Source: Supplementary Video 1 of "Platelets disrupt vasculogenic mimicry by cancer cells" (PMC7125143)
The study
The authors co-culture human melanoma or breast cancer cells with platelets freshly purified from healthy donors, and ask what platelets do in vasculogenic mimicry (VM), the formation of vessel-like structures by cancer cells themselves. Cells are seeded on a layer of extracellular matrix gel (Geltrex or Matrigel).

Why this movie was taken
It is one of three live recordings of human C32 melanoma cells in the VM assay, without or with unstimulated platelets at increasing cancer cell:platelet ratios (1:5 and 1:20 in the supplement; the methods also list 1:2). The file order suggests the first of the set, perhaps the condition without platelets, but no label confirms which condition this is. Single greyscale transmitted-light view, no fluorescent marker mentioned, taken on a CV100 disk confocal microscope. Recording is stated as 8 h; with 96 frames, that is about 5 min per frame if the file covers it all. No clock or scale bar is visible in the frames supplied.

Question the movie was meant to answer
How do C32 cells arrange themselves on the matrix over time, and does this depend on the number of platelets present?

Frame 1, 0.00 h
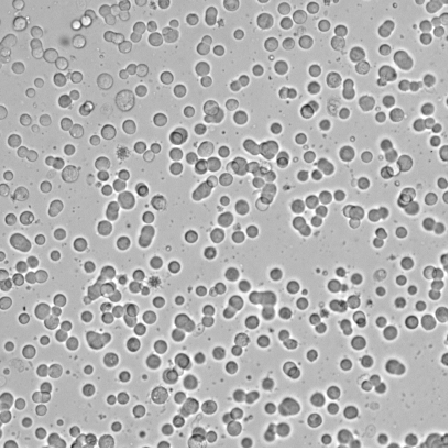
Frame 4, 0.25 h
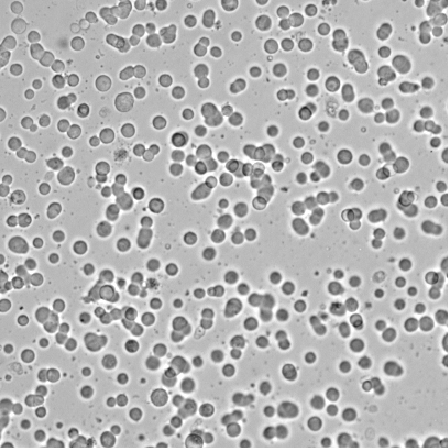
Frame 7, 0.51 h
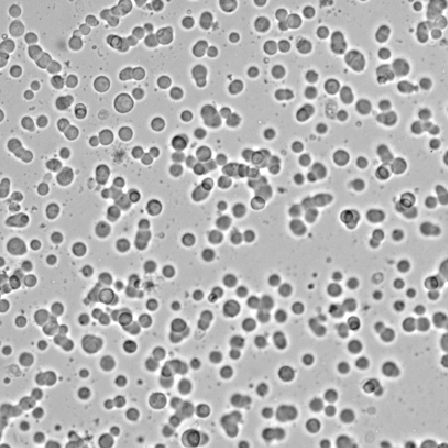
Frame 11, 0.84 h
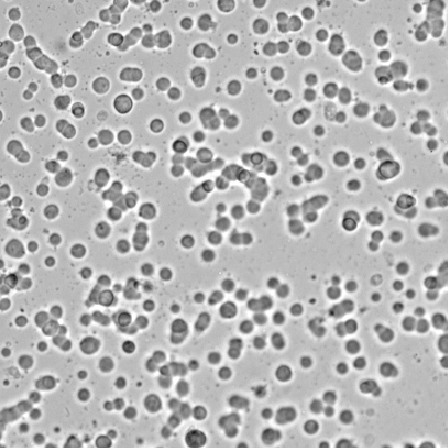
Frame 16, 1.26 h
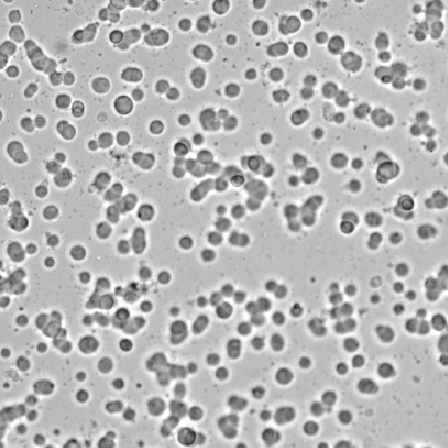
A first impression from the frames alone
C32 cells round up into islands instead of forming cords in a field rich in platelet-sized specks. Seen: touching cells compact within the first hour, islands grow by short-range recruitment, and at 8 h there is no closed mesh; single cells stay round almost throughout. From the notes: the companion recordings of the same line show cords and loops within the same time, and open gel here carries more dark specks. Inference: cell-cell cohesion plus cortical tension beats grip on the matrix. If the specks are platelets, a high platelet load could block the spreading step, for example by coating the gel or the cells or by releasing factors that lower matrix adhesion. The defect appears early, at spreading, so this looks like failure to start a network rather than collapse of one. The condition is unlabelled, and the file order suggests the opposite reading.

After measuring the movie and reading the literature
Melanoma cells clump instead of networking among platelets
In this one recording melanoma cells stay mostly round and gather into small separate clumps instead of joining into a vessel-like mesh, most likely because this is the well with the most platelets, which is the effect the source paper itself reports.

What cannot be tested comes first: the file has no condition label, the specks carry no platelet marker, and there is one field per condition. The caption's word order would even suggest that Video 1 is the platelet-free well.

Within those limits the observation holds. In Video 1, C32 melanoma cells meet their neighbours, round up into small clumps and never build a mesh: no gap is enclosed at 10 of 10 sampled times. Late in the movie the largest connected object holds 11-13% of the cell area across four mask thresholds, with no enclosed gap in 8 of 8 tests. The same measurement finds the network that is plain to the eye in Video 2 (81-97% in 7 of 8 tests, 39% in one), and Video 3 lies between (20-39%). Starting detections are similar in all three, about 411 to 433.

The first reading needs three corrections. Joining is early (96 objects fall to 77 by 0.9 h), but clumps become compact mainly between 1 and 3 h. Mean clump area does not keep growing after the first hour. The clumps are not wholly separate: thin strands are visible at two places.

The speck claim holds. Focus drifts, so I sampled 20 frames per movie. Median density on open gel is 63, 25 and 14 per 10,000 pixels in Videos 1, 3 and 2, and the order survives four detection thresholds. Speck load is ordered opposite to network completeness. Specks are not clearly concentrated at cells.

The simplest account is that the files are not in caption order and Video 1 is the 1:20 platelet well. Fig. 1B shows C32 at 1:40 as round cells and small clumps on speckled gel, with a mesh in the control and a graded fall in branches, and the text says the videos capture this disruption. The paper already ran controls the first reader proposed: inert beads cut C32 networks by 28% and releasate by 38%, against about 90% for platelets at 1:40.

The mechanism offered, cohesion and tension overcoming grip on the gel, is untested. Related work makes adhesion relevant: CD36 loss reduces C32 adhesion to Geltrex and VM, and desmoglein 2 loss leaves C32 in loose clusters. 'Failure to start' describes this field only, since platelets also undo formed networks.

What remains beyond print is timing in a single field. The finding is real, and it is the source paper's main result.

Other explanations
1. Video 1 is the platelet-free control and failed: about 4%. For: caption order. Against: the C32 controls I viewed (Fig. 1B, 2A, 2B, Supplementary Fig. 3; 4 of 4) form networks, and Video 1 has the most specks at every threshold.
2. Lower cell density: about 3%. For: counts are approximate and Video 1's mask is smaller, though the other movies start defocused. Against: similar starting detections, 411-433.
3. Unhealthy cells, with specks being debris: about 5%. For: no viability stain, granular material around clumps late, and specks not clearly concentrated at cells. Against: specks are abundant from frame 1 and fit a graded three-movie series. The paper's viability test found no loss at 1:40, but in MDA-MB-231 and not C32.
4. Spatial obstruction by particles: part of the mechanism at most. Inert 2 µm beads at 1:40 cut C32 networks by 28%, against about 90% for platelets.
5. Focus artefact: rejected for the end state (8 of 8 threshold tests); it affects early masks and speck contrast.

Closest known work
Nearest: PMC7125143 (source, opened): same cells, assay, movies and result. What is left is only the timing and clump-shape numbers from one field.
PMC5216812 (opened at search words): C32 with desmoglein 2 knockdown on Matrigel, with time-lapse, gives fragmented networks or small, loose clusters. Same lack of a mesh; the cause is gene knockdown and weak cell-cell contact, whereas clumps here look compact.
PMC8254274 (opened at search words): CD36 supports C32 adhesion to Geltrex and laminin, and its knockdown reduces VM. Makes an adhesion route plausible; no platelets in the passages read.
PMC7484666 (opened at search words): lysates of platelets from liver-cancer patients taken after ablation give more tubes than lysates taken before, in liver cancer cells. Different material, cells and comparison.

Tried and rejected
Lower seeding as the cause: similar detections. Repeated frames, jumps or drift: none of note. Mask or spot threshold as the source of the ordering: order unchanged. Specks gathering at cells: not supported. 'Never bridges': dropped, because 2 strands are visible. Axis ratio as a cross-movie spreading score: too few isolated cells in Videos 2 and 3. Early connectivity comparison: unusable because of defocus halos. One threshold scan returned no output and was rerun. Six literature searches: the five on networks or platelets and melanoma showed no second report of platelets blocking melanoma networks in the results returned; the sixth gave general background.

